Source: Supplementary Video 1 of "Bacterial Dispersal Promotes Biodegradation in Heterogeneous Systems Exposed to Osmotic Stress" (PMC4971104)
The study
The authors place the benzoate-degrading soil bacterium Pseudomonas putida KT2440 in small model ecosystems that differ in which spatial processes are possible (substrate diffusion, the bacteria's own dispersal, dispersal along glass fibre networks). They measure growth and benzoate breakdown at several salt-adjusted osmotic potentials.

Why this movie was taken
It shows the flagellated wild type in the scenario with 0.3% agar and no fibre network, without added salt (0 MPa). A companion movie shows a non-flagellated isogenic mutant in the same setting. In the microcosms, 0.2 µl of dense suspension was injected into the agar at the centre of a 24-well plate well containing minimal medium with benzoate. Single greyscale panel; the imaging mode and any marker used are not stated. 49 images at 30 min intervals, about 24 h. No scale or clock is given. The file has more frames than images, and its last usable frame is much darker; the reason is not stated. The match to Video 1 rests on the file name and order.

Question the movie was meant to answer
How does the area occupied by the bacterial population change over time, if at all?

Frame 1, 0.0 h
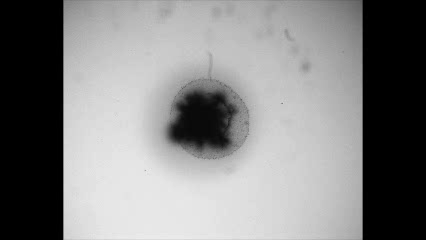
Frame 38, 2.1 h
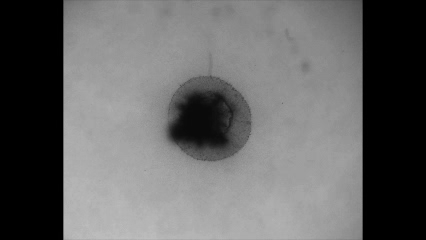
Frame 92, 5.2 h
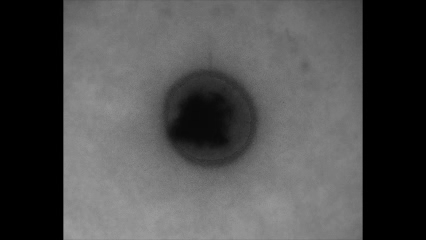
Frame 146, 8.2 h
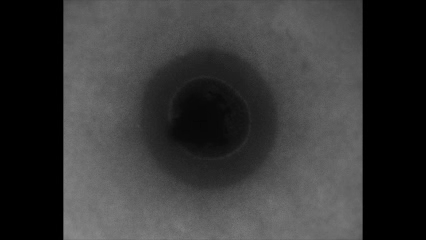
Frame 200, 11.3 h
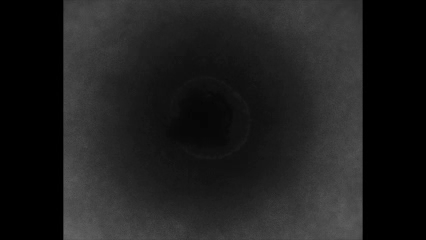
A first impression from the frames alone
Spread comes in two separate waves: a fast sparse halo, then a slower dense front about 4 h later. Seen: a faint halo widens from the first image and reaches most of the view by about 1.4-2.1 h. The disc margin barely moves over the same period. A much denser band leaves the disc only from about 3.6-4.1 h, at first at roughly a quarter of the halo's speed. Established: swimmers in soft agar often form a single growth-fed front, and dense inocula can move slowly at first. Inference: the population may split into early leavers and a retained dense fraction, through differences in motility, crowding or the inoculum's position. The second front would then invade gel already seeded with cells, not empty gel. The background does not predict two waves.

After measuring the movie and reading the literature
Soil bacteria spread in two separate waves
In one filmed well, swimming soil bacteria injected into soft gel sent out a faint, fast ring straight away and, about four hours later, a much denser ring that started slowly and sped up; one well of a mutant without flagella showed neither.

When motile Pseudomonas putida is stabbed into soft agar, one usually measures a single spreading edge. This well shows two. Differencing successive images reveals a dark ring already moving in the first half hour. Its radius grows from 65 to 138 px over six intervals at a steady 29 px/h, better described by constant speed than by diffusion. Meanwhile the disc around the stab barely widens. At 4-4.5 h a much darker ring leaves the disc edge, at first at 9% of the halo's speed, then accelerating to 43% by 9-11 h. At 80 px from the centre, darkening peaks near 1 h, falls, and peaks again near 10 h, so these are two events.

The reader's description holds, with two corrections. The dense front accelerates rather than keeping a fixed fraction of the halo's speed. And the view fills partly through a uniform 4-5% dimming per half hour in every corner, ahead of the halo, whose cause I cannot tell.

What the rings contain was not tested: no cell is resolved and there is no depth information. The one non-flagellated well has neither ring. The detector finds added rings of about the wild type's weaker amplitude there, though it would miss one less than half as deep. Diffusing liquid should have appeared in both wells, so swimming cells are the likely content of the halo.

The reader inferred one population splitting into leavers and stayers. The geometry makes this uncertain. The two centres never overlap: six of six halo intervals and thirteen of thirteen dense-front intervals up to 11 h, under six analysis settings. The halo lies near the blurred clump; the dense ring starts on the sharp disc. The inoculum may therefore have two parts, a deep stab and a thin disc, consistent with the authors' scheme. Against clean independence, the dense centre drifts from 209 to about 206.6 px, towards the halo's, by 11 h. Oblique light could also shift a blurred ring. I put two sources at even odds. Growth as the driver of the dense front is a guess: its exponential rate, 0.20 per h, is near the growth rate, yet it starts before the 7.3 h lag seen in liquid.

The paper cites the videos once, for motility, and reports no fronts or speeds; its well counts start at 6 h. Nearest is linear spreading of P. putida in 0.3% agar; multiple bands and retained cores are known in E. coli. What remains new, from one well and a limited search, is the prompt faint front ahead of a delayed dense one. Gel cores ahead of the dense front at 3 h, or a z-stack, would settle it.

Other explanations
1. One source, split population (reader's view: early swimmers, retained dense cells). For: two fronts with different speed laws; dense centre drifts towards the halo's. Against: centres do not overlap and each lies near a different visible structure (37). About 25%.

2. Two successive chemotactic bands following different attractants or oxygen (Adler's bands, cited in PMC8536744). For: separate rings, constant halo speed. Against: centre mismatch; slow, accelerating second front. About 10%.

3. Halo is diffusing liquid, solute or refractive change. For: present at the first image; no cells resolved. Against: absent in 1 of 1 mutant well (33); radius linear in time (17). About 10%.

4. Optical or lamp artefact. For: uniform dimming in 4 of 4 corners (16); imaging mode not stated. Against: a smoothly moving complete ring cannot come from lamp drift; mutant background steady. Under 5% for the rings; open for the uniform dimming and for part of the centre offset.

5. Gel compression wave, proposed for KT2440 in soft agar (PMC5025637). Against: described as just ahead of the swimming front, not hours before it at several times its speed. Under 3%.

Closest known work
Nearest: PMC9765564 (opened at passages, 27). P. putida injected into 0.25-0.30% agar, with a non-motile double mutant; culture radius rises linearly, attributed to reproduction plus motility. Same: species, gel, dependence on motility. Left as new: a prompt faint front hours ahead of the dense edge, and an accelerating dense edge.

PMC8536744 (opened at passages, 29): E. coli travelling bands in a microchannel; recalls Adler's bands of motile 'subpopulation(s)'. Differs: sparse inoculum, bands after hours of growth.

PMC8903832 (opened at passages, 35): dense E. coli in porous gel; a front leaves while some cells stay in an oxygen-poor core. Differs: no delayed second front in those passages.

PMC12873837 (opened at passages, 34): E. coli fronts in hydrogel, delayed by phage. Differs: one front.

PMC12205082 (opened at passages, 36): P. putida single-cell trapping in 0.25-0.3% agar. Differs: no population fronts.

PMC5025637 (opened at passages, 28): KT2440 in soft agar, compression wave ahead of the front. Differs: explains gaps between colonies.

PMC5988668 (not opened, abstract only, 22): E. coli of differing ability sort within one band.

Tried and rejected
Rings as lamp or exposure drift: rejected; a complete moving ring remains after local differencing (11, 15). Halo as pure diffusion: R^2-linear fit is worse, 4.1 against 1.1 px (17). Shared centre: not supported; ranges do not overlap through 11 h under six analysis settings (37), but the dense centre drifts towards the halo's, so I narrowed the claim of independent sources. My first fit held the dense centre nearer 209 for longer (15); the wider search shows the drift starting by 7-8 h (37). Detrending moves the halo centre right by 1-2 px in most full-ring fits (37). Mutant null: valid down to 0.015, not at 0.006 (33), so a very faint mutant halo is not excluded. Third trailing band at about 14-19 h (26): not claimed; grey levels near 10-16, where one level is 6-10%. Absolute speed: no scale.

